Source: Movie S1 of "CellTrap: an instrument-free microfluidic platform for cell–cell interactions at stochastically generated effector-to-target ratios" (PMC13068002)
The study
The authors built a PDMS-on-glass chip with 1024 parallel dead-end traps, each closed by narrow filter channels. Cells are loaded at random, so traps receive different numbers of immune (effector, E) and cancer (target, T) cells, which are then filmed together.

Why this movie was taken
It is the test with primary human cells. PBMCs (blood mononuclear cells, stimulated with IL-2 for 24 h) share traps with human U87 glioblastoma cells expressing GFP. Green is GFP in the U87 cells; grey is bright-field, where the PBMCs are seen without a colour of their own. The authors use GFP intensity and bright-field shape to judge the state of the target cells. After a title card, sections show sets of traps; the E:T ratio is printed above each trap. The movie covers 1:1, 2:1, 1:2 and 2:2, plus a control without PBMCs (0:≥1; five traps in the last frame). Flow is near-static. A clock in hours is printed; the last frame reads 12:20. No scale bar is visible in the frames supplied; traps are designed 30 µm wide, with 2 µm wide filter channels.

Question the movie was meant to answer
How do the U87 cells look and behave over time with and without PBMCs, and does this differ with the E:T ratio?

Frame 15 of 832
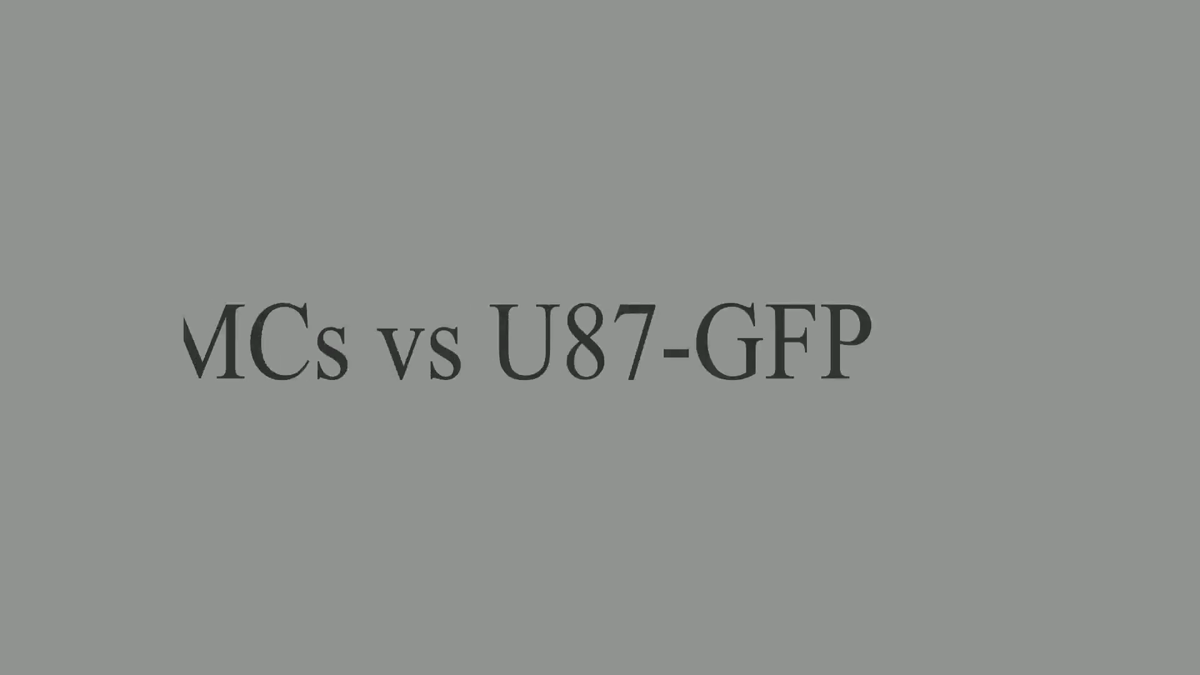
The system pairs human blood mononuclear cells with U87 glioblastoma cells in tiny dead-end traps, so each tumour cell meets only the few immune cells loaded beside it. PBMCs are a mixture of T cells, NK cells, B cells and monocytes. In other work, IL-2 primes mainly NK cells and activated T cells, raising their perforin and granzyme stores and their motility. A primed NK cell that touches a tumour cell weighs activating against inhibitory signals, then may form a synapse and release granules that permeabilise the target or drive it into apoptosis. Many PBMCs are not killers, so at 1:1 the identity of the single effector probably matters as much as the ratio.

U87 cells are adherent and normally spread and migrate once attached. Their cytosolic GFP should stay bright while the membrane is intact; sudden loss would suggest leakage, whereas rounding or blebbing with retained GFP could be early apoptosis. Dimming alone could also be bleaching or focus drift, hence the PBMC-free control.

No cells are visible yet: the frame is a title card naming PBMCs against U87-GFP, so the starting state of either partner, and any contact between them, remains unknown.

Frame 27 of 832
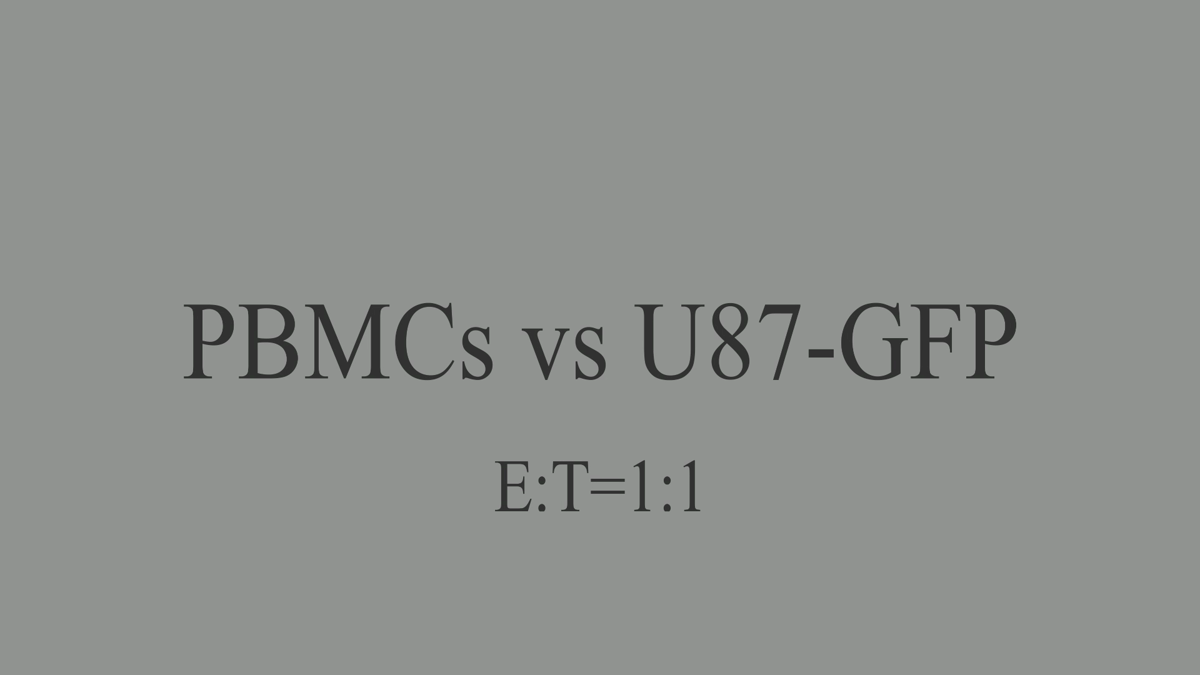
The first pairing will be one PBMC with one U87 cell, as the title card now announces E:T = 1:1, but no cells are in view yet, so nothing about either partner has been observed.

At this ratio a tumour cell has no second effector to add to the damage. In other work, single cytotoxic lymphocytes can kill alone, but many contacts deliver only sublethal hits, and death often follows when several hits accumulate before the target repairs its membrane. A lone effector would have to supply those hits itself, through a long contact or repeated ones, and the closed trap probably favours this by keeping the pair close together. If the traps in this section differ from one another, the likeliest reason would be which type of PBMC each received, although differences in U87 health at loading could produce the same spread.

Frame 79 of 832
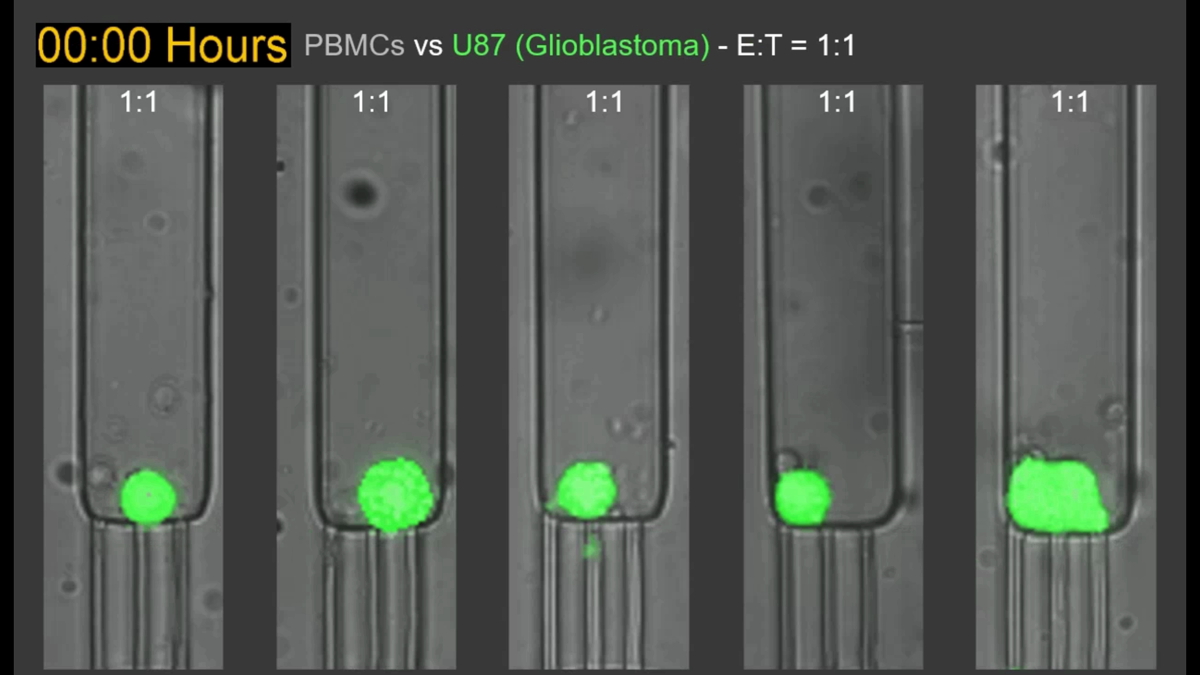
The U87 cells begin the encounter with their GFP retained, which argues against gross membrane rupture at 0 h. Four are rounded, as expected of adherent cells recently detached and not yet spread. Going by the 30 µm trap design, they are roughly 13–18 µm across. The fifth is broader and angular, so it may already be attaching, or be pressed against the end wall; two touching cells are also possible despite the 1:1 label.

Loading flow has carried the tumour cells to the filter end, where small unlabelled bodies, probably PBMCs, lie beside or against the U87 cell in the first, fourth and fifth traps. The partner is harder to identify in the other two. Closeness here reflects delivery, not proven recognition or a synapse.

In the third trap, GFP-positive material sits inside a filter channel. The U87 cell was probably squeezed into the 2 µm gap or shed a fragment there, so this should not be counted as immune damage.

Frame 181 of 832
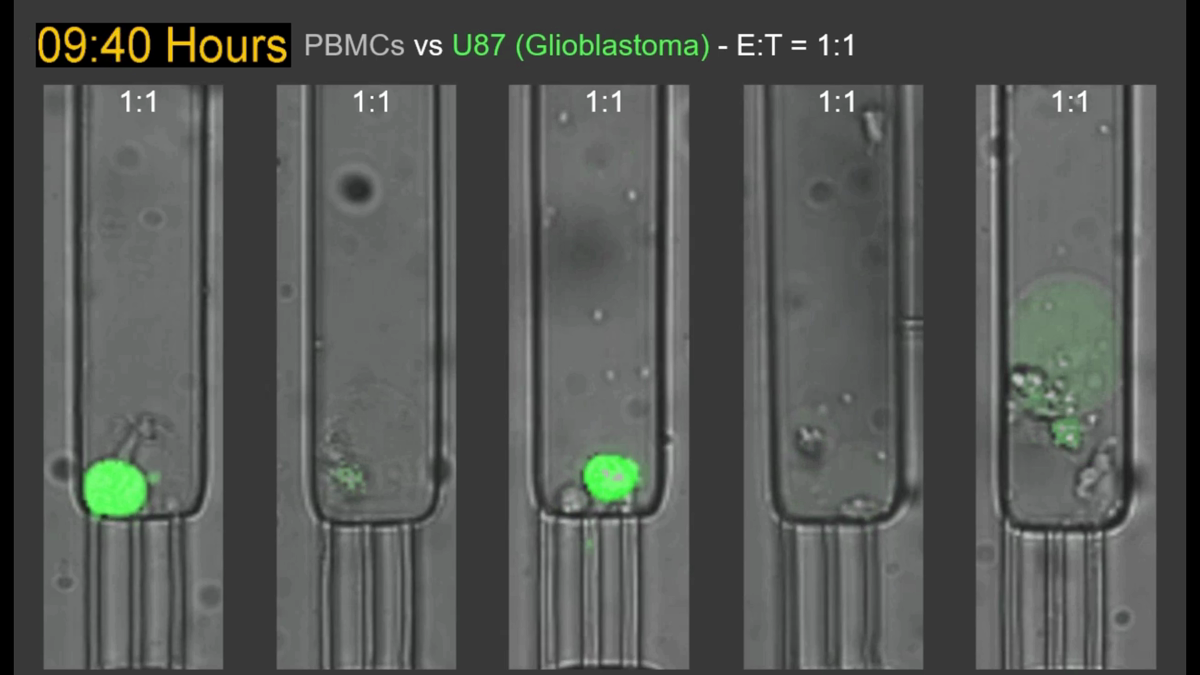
Three of the five U87 cells die by swelling and losing cytosolic GFP, while two remain bright. Bleaching cannot explain this, since the survivors share the imaging. The second target rounds up beside an elongated PBMC by 02:40, swells into lobes at 04:00 as GFP seems to haze the medium, and is a pale, ballooned ghost by 04:40. The fifth throws out large blebs from 02:40, balloons with its GFP still held at 06:20, then dims by 08:00, as if its membrane began to leak after swelling. The fourth splits into lobes at 07:40, swells at 08:00 and is almost gone by 08:40.

Perforin-granzyme killing ending in lysis would fit, probably through pores that admit water and ions, but no granules are visible. The fourth target's PBMC lies against it from 0 h to about 02:20, keeps away from 03:00 to 06:40, then meets it again at 07:00, within an hour of lysis. A second hit on an already damaged cell would fit, but the timing alone cannot prove it.

Several U87 cells extend long GFP-filled processes into filter channels and withdraw them, suggesting active probing. The speck seen in the third trap's filter at 0 h is different: it stays detached and still until a process grows into the same filter at 02:40, so it was probably shed or squeezed off.

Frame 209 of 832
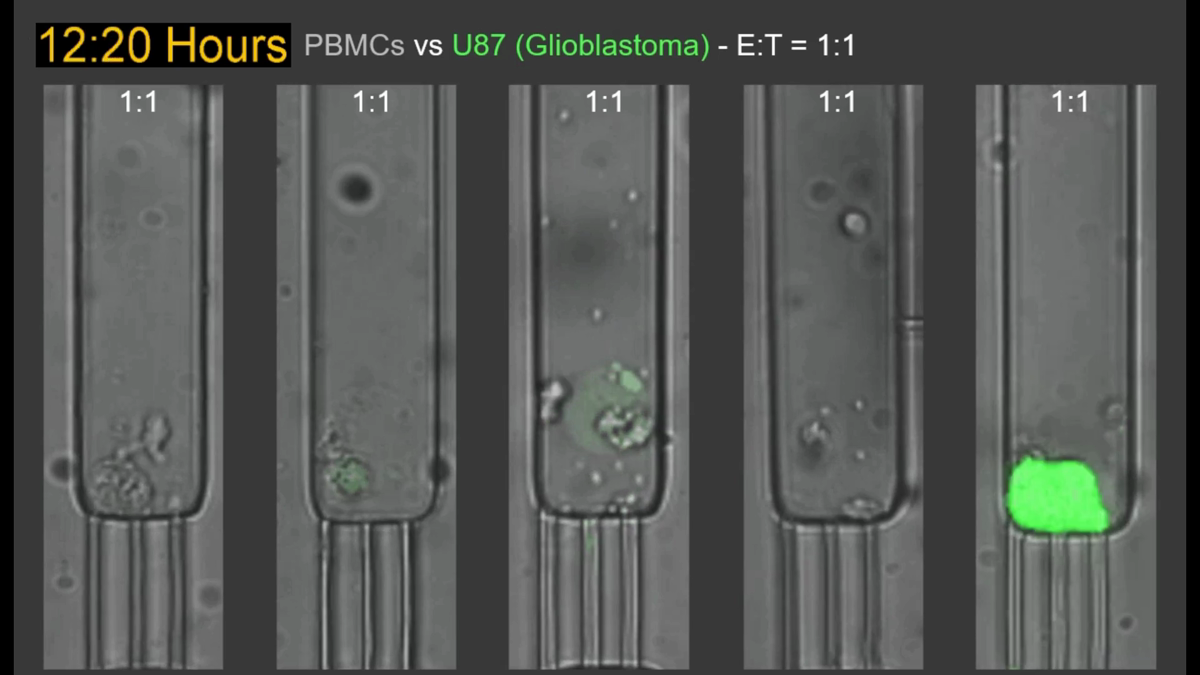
The last two U87 survivors now die, so by about 12:00 all five 1:1 targets have lost most of their cytosolic GFP. Survival at 09:40 was therefore a delay, not lasting resistance. The first target is bright beside an elongated PBMC at 10:00, but by 10:20 it is a granular remnant without GFP, which suggests abrupt membrane rupture within one 20 min sampling step. The third becomes irregular at 10:20 with an unlabelled cell lying against it, swells while still bright at 10:40, dims at 11:00, and by 11:40 is a pale balloon around a condensed body, much like the fifth. Contact-dependent lysis fits both, but without the PBMC-free control it remains unproven.

The effectors probably outlive their targets. The first trap's PBMC stays on the remnant and keeps changing shape to 12:00. The fourth trap's PBMC travels down to the remnant by 10:20, then leaves and rounds up by 12:00, so it still patrols the trap after its target is lost.

The fifth U87 has not revived: its intact, angular shape at 12:20 matches 0 h, so that clip has almost certainly restarted.

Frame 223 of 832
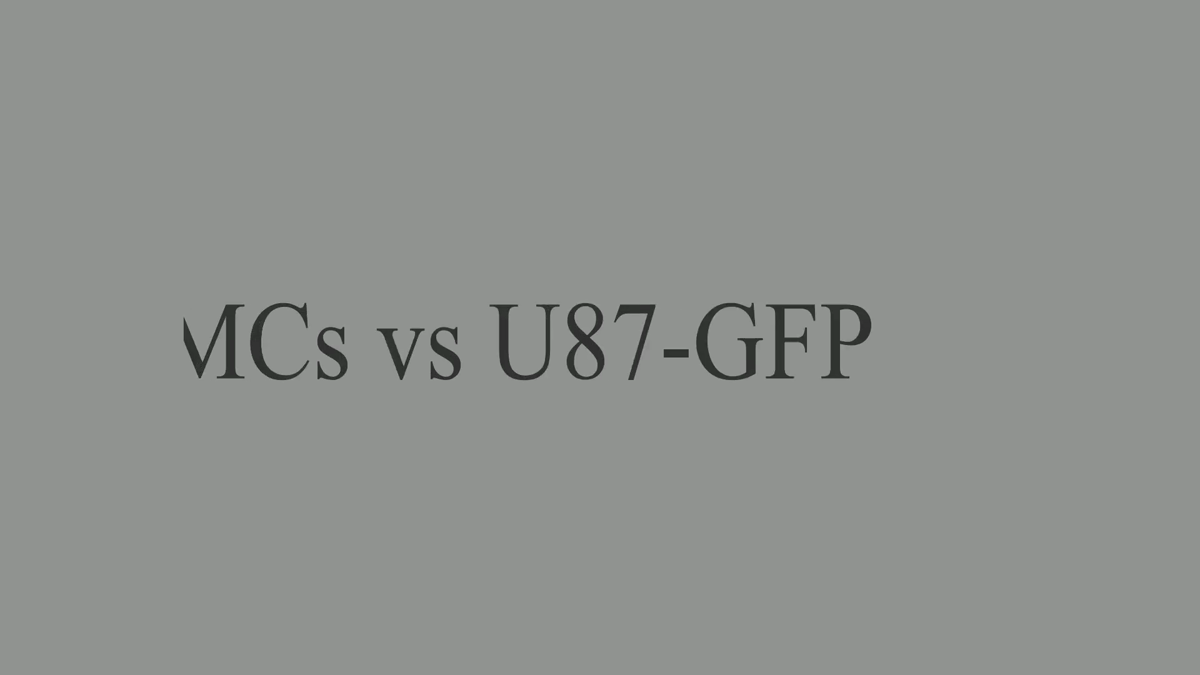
No cells are in view: a title card, its ratio not yet shown, separates the 1:1 traps from the next section, so this interval adds nothing about either partner.

The 1:1 result does shape what to look for next. All five displayed U87 cells lost most of their GFP within about 12 h, so if the next section is 2:1, a second PBMC can hardly raise the fraction dying among such examples. It could bring death earlier, or narrow the spread between targets lost by about 5 h and those lasting beyond 10 h. In other work, hits from separate killer cells can add up before a target repairs its membrane, and two random PBMCs are likelier to include a killer. Five selected traps cannot give a killing rate, and the PBMC-free control is still needed.

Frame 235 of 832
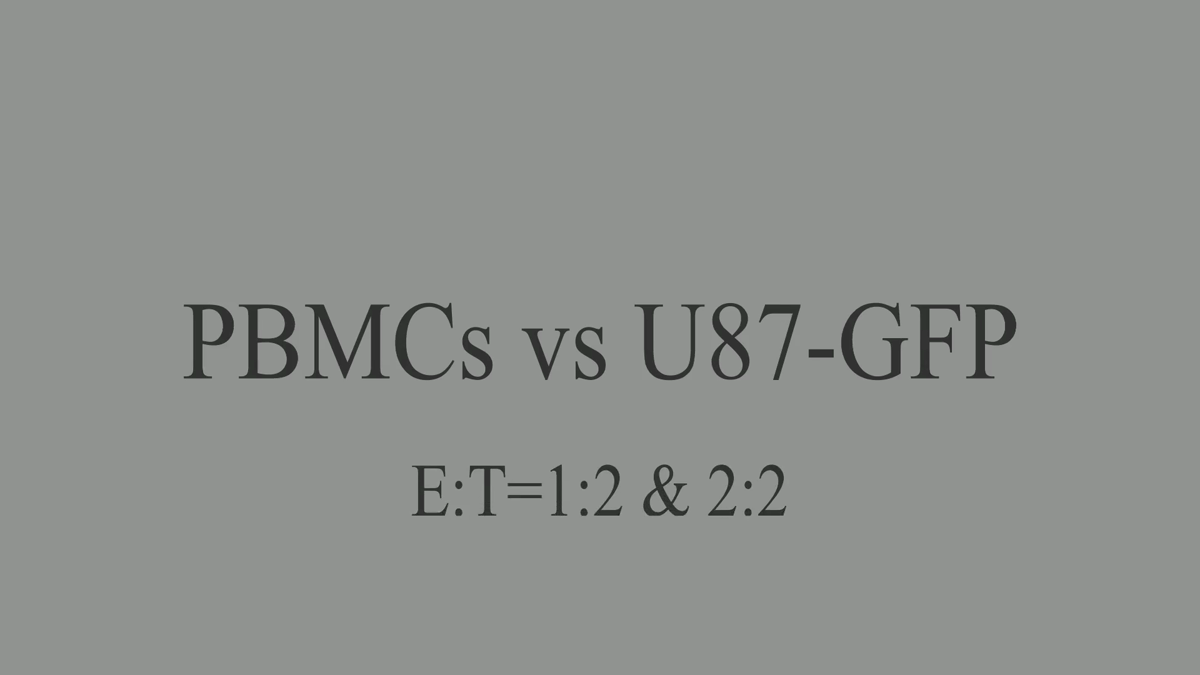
Each trap in the next section will hold two U87 cells, facing either one or two PBMCs, as the card now reads E:T = 1:2 & 2:2. This is not the 2:1 set I was anticipating. No cells are in view, so neither partner has been observed yet.

A second target changes the test, because a lone effector must divide its time and granules. In other work, NK cells and cytotoxic T cells can kill serially, detaching from one target before engaging the next, though not every killer does so. If a PBMC visits both U87 cells and they die in that order, serial killing would be supported. If one dies while its neighbour in the same medium survives, contact-dependent injury becomes likelier than a generally hostile trap, though unequal health remains possible. Near-simultaneous death without contact would instead suggest shared stress or secreted factors. The 2:2 traps keep the 1:1 ratio but allow two effectors to converge on one target.

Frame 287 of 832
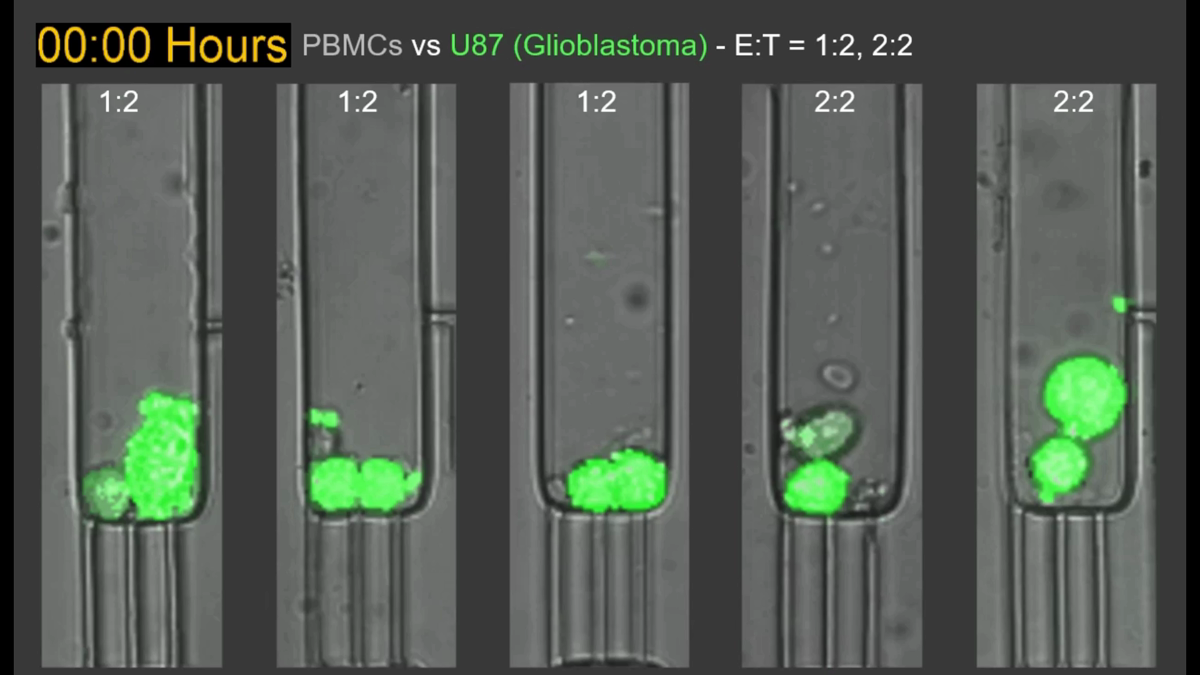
These U87 pairs do not start in equal condition, so later deaths will need judging against each cell's state at 0 h. Most targets hold strong cytosolic GFP, but in the first 2:2 trap the upper U87 is dim and patchy, with GFP in clumps and unlabelled bodies against it. It probably leaked or was dying before filming, although low expression is possible, so its loss would be weak evidence of PBMC killing.

The first 1:2 trap is ambiguous: a dim round cell, about 11 µm across, sits beside a large, irregular GFP-bright mass. It could be a weak second target, or a PBMC carrying tumour-derived GFP if the mass is two U87 cells.

Loading has pressed the targets together, most clearly in the other two 1:2 traps, where a small unlabelled body, probably the PBMC, lies at one end of the pair. That effector can reach the nearer U87 first, giving a useful test of sequential killing. PBMCs are not clearly identifiable in the last 2:2 trap.

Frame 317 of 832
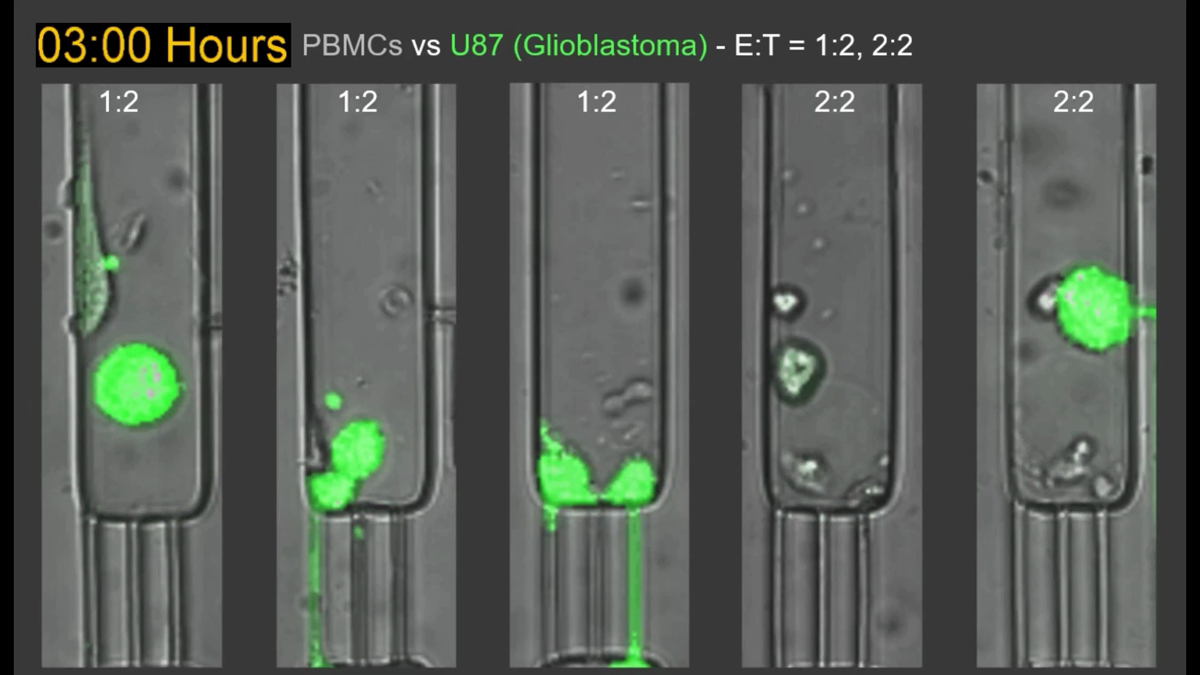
Two U87 cells lyse early in the 2:2 traps, while those in the 1:2 traps keep their GFP and move actively. In the first 2:2 trap, the bright lower target is irregular at 01:00, a dim balloon by 01:20 and almost invisible by 02:40, so its membrane probably failed within one 20 min step. Its already compromised neighbour condenses into a refractile body and remains weak evidence.

In the other 2:2 trap, the smaller U87 blebs at 01:00 with a probable PBMC nearby, then swells into dim lobes by 01:40. A similar unlabelled cell then stays against the surviving U87, changing sides by 03:00. This could be the start of serial attack, but two effectors are present and the second target is still intact.

In the first 1:2 trap, a dim GFP-positive cell spreads along the wall, making the earlier dim round cell probably a low-expressing U87, not a PBMC. The other 1:2 pairs push processes into filter channels, consistent with active probing.

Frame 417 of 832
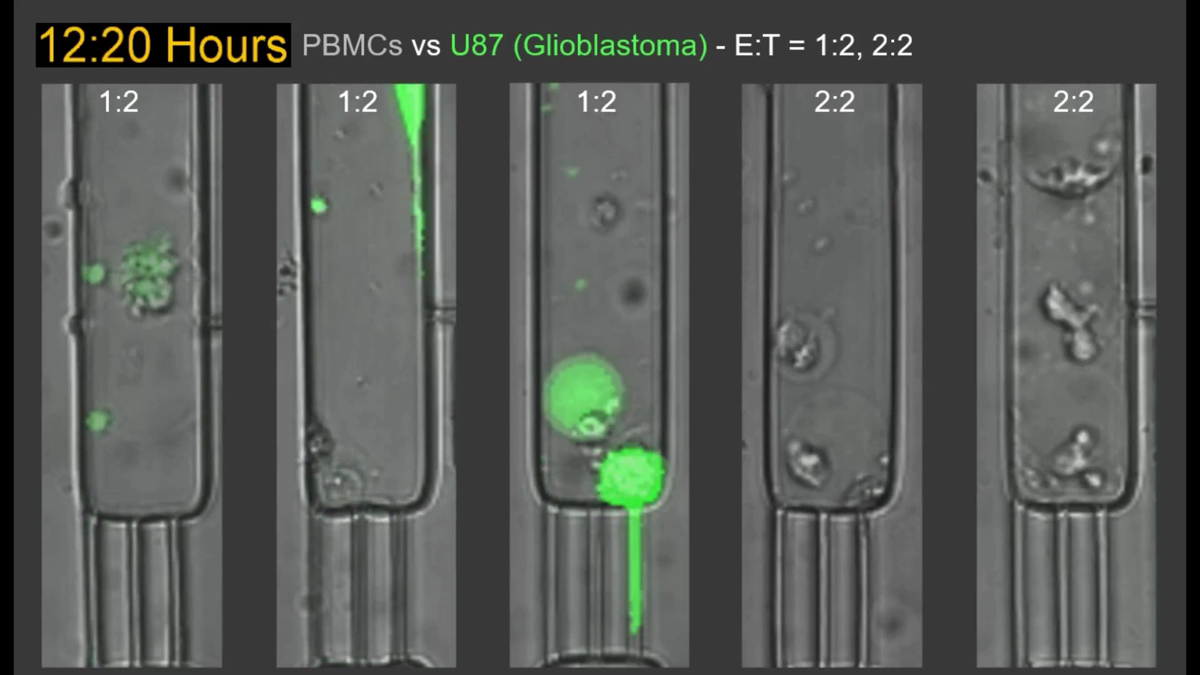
Neighbouring U87 cells sharing one medium now meet different fates, which favours local injury over a generally hostile trap. In the second 1:2 trap, an unlabelled body, probably the PBMC, stays beside one target, which swells at 10:20 and loses its GFP between 10:40 and 11:00; the other pulls away, elongates and migrates up the opposite wall, still bright. In the first, a PBMC meets the bright U87 at 04:20; the target swells into lobes at 04:40 as GFP seems to haze the medium, and is a granular remnant by 05:20. Its dim partner migrates out of view by about 03:40, returns at 07:00, reaches the filter end by 08:20, rounds up, then shrinks and disappears by 12:00 beside a GFP-positive strand in the filter, so escape or death is possible.

The third 1:2 trap complicates a simple contact story. Its PBMC leaves the pair by 03:20 and stays away in every sample, yet one target swells by 11:40 and is a dimming balloon at 12:20. Delayed injury or death unrelated to contact is possible; its neighbour stays bright.

Both 2:2 pairs are lost. In the last trap, unlabelled cells flank the surviving target at 06:00; it balloons by 08:00 and is a ghost by 09:20, fitting serial or cooperative attack. The compromised U87 in the other did not simply condense, as I said: it swells into a GFP-dim balloon by 04:40, then fades, like secondary necrosis.

